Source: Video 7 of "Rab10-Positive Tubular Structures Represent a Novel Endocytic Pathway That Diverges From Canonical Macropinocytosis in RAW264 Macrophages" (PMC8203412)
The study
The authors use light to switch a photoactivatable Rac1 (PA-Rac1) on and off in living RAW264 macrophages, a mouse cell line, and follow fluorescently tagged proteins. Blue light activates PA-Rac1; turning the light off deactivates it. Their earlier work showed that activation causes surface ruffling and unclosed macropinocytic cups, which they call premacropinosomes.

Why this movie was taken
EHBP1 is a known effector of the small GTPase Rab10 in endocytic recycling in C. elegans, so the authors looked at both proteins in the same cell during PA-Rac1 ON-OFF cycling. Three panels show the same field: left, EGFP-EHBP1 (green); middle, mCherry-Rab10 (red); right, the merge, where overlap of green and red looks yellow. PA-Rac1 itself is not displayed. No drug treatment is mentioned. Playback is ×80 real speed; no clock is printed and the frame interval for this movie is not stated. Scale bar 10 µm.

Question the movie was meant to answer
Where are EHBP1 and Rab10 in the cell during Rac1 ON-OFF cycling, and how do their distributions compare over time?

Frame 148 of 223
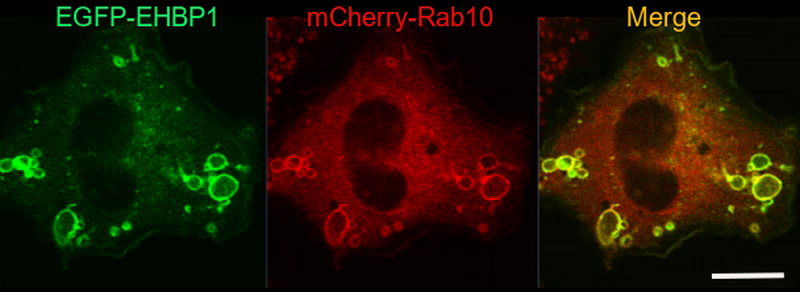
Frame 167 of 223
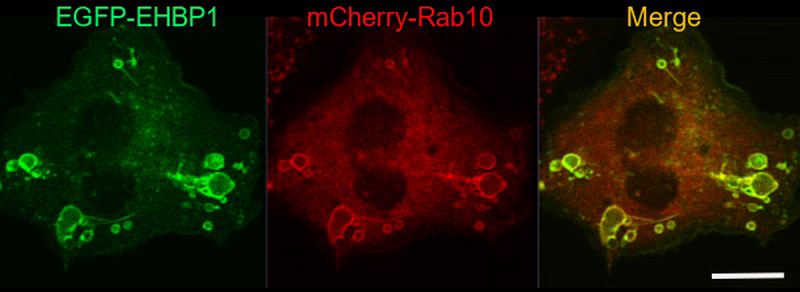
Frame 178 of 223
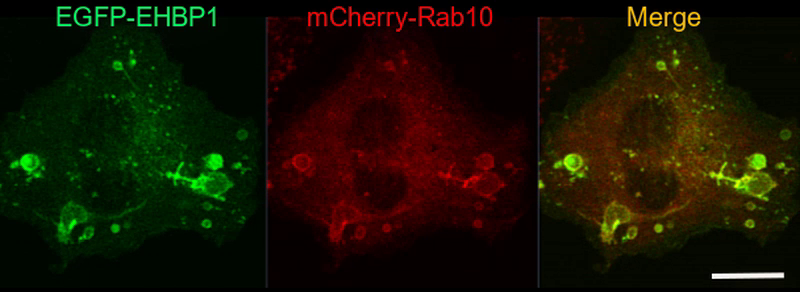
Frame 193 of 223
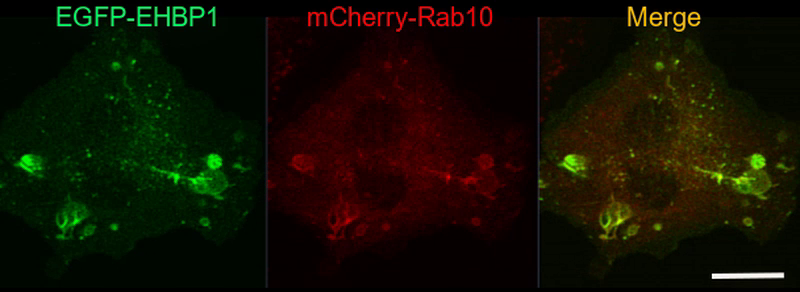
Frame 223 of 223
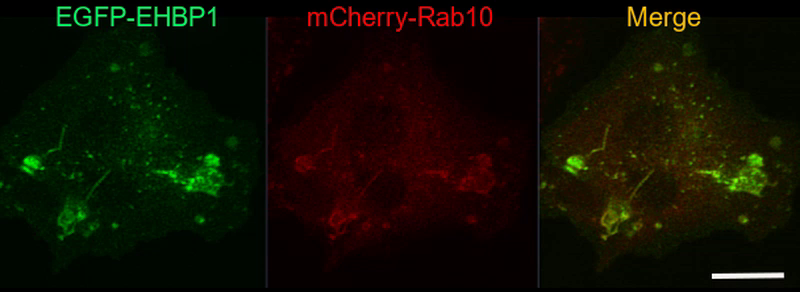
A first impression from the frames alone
Two distant cups lose their smooth outline in the same short window. Seen: both large cups have rounded or oval profiles up to about frame 165. By frame 172 both are drawn into corners and carry long or branched EHBP1/Rab10 tubules. The marginal ruffle-like fold is gone by about frame 174. Inference: near-simultaneous change at distant sites points to a cell-wide cause, such as Rac1 switch-off with actin coat loss, a change in cortical tension, or water loss from the cups, more than to independent motor pulls. A focal shift spans the same frames and could also produce the change, although the angular outlines persist afterwards.

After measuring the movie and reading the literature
Shared timing of two cups is not established
In one cell, two large cups do become cornered and trail tubes, as the source paper describes, but both had tubes before the supposed shared moment, and that moment falls in a field-wide focus drift, so a cell-wide trigger is not shown.

Macrophages with light-activated Rac1 form open cups coated with Rab10 and EHBP1, which later draw out into tubules. The first reader saw two large cups on opposite sides of one cell lose their smooth outlines between frames 165 and 184 and suggested a cell-wide cause. The tests that would settle this, a z-stack and the light log, do not exist for this movie, so cause is untested.

The end state is real in 2 of 2 cups: by 171-177 both are cornered with tubules, in both channels. A common step is not. Each exposure is repeated about 3.7 times, so frames 165-172 are three exposures. The lower-left cup had a protrusion by 121-136 and was elongated (aspect 1.66) at 147. The right cup was joined to a tubule by 102, and its circularity at 169-173 (0.913-0.916) lies in its earlier range, 0.897-0.943. The fit does register synthetic corners. The marginal fold fades at the bottom by 166-173 but at the upper right only after 173.

The optical section also moves. The upper nucleus loses contrast (0.32 at 147, 0.61 at 181), interiors brighten in 3 of 3 large cups measured, a small vesicle opens from disc to ring, and a neighbouring cell's granules dim. Movement towards the cell base is inferred. Angular outlines persisting later is no counter-argument, since the dimming continues to about 211.

Some results go against me. The lower-left tubule tip advances about 55 px between 162 and 177, the right cup does lose about 0.035 circularity, overall sharpness is flat, the lower nucleus changes little, and one of two tracked vesicles closes again. Real remodelling therefore overlaps the drift.

In other movies, separated pairs were staggered in 2 of 2 cases (Movies 2 and 14); one touching pair in Movie 14 deformed together. A single light-off step is unlikely, since the paper says EGFP imaging at 488 nm activates the tool and exposures here are evenly spaced. Water loss fits poorly with open cups and near-constant right-cup area.

The nearest paper is the source, which reports cup-to-tubule change; Figure 5A shows the right cup already tubulated, and Figure S1 has no synchrony measure. Only the synchrony would be new, and it is not established. I put a common trigger of this kind at about 7-8%.

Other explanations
1. Cell-wide Rac1 switch-off or actin/tension loss (about 8%). For: bottom fold fades and LL's tubule lengthens in the same exposures; the paper says tubulation follows deactivation. Against: tubules pre-exist; upper-right fold persists to 173; bystander UR stays compact and convex (solidity 0.955-0.969, 158-184), though its section shrinks. Light timing is not recorded. The paper says 488 nm imaging of EGFP-Rab10 at 15-s intervals activates PA-Rac1; exposures here are evenly spaced with no pause, so one OFF step near 165 is unlikely but not excluded.
2. Independent, partly overlapping motor-pulled growth with little help from focus (about 14%). For: the paper shows tubules moving along microtubules, extension inhibited by nocodazole; LL growth at 162-177. Against as a full account: field-wide focus signs.
3. Water loss from cups (about 3%). Against: RR area 463 px (162), 441 (173), 434 (177); FM4-64 labelled such structures within 20 s, so the paper holds them open. For: UR outline area falls 322 (147) to 209 (181), which a section near a cap also gives.
4. Bleaching, saturation, splice: cannot open a vesicle into a ring or raise signal at 214; repeated frames only inflate time resolution.

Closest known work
Nearest: PMC8203412 (source, opened): same cell type, tags and cup-to-tubule change after Rac1 OFF. Left as new: only the claimed synchrony between distant cups, which is not established.
PMC8042924 (passages opened): PA-Rac1 ruffles need continuous activation; deactivation leads to contractile processes and macropinosomes; RPE1 cells, no Rab10 cups.
PMC9203271 (passages opened): osmotic shrinkage of closed macrophage macropinosomes aids budding via tubular extensions; these cups are held to be open.
Search abstracts only: PMC4894640 (RAB-10/EHBP-1 and actin on C. elegans tubular endosomes), PMC8325962 (JIP4/Phafin2 tubules on macropinosomes), PMC9630563 (macropinosome resolution).

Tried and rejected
Circularity step detector: validated on synthetic corners, but RR stays in its earlier range and LL was already low. LL contours after 177 and UR contours after 166 rejected on overlay; UR re-measured with an independent outline (its frame-136 fit merged with a neighbour). Fill test on the left-edge cup, top and right-edge vesicles failed to segment, so they count neither way. Lower-left small cup is a ring at 166-181 and fills by 192. Vesicle at (115,230) opens at 143-169 then closes: not used as support. RR ridge length includes touching cups. LL tip tracing breaks after 181. Early frames 1-40 also have low nuclear contrast (0.57-0.70) with small round rings, so plane alone does not make cups angular. Five searches found no report of synchronous cup collapse; weak evidence.

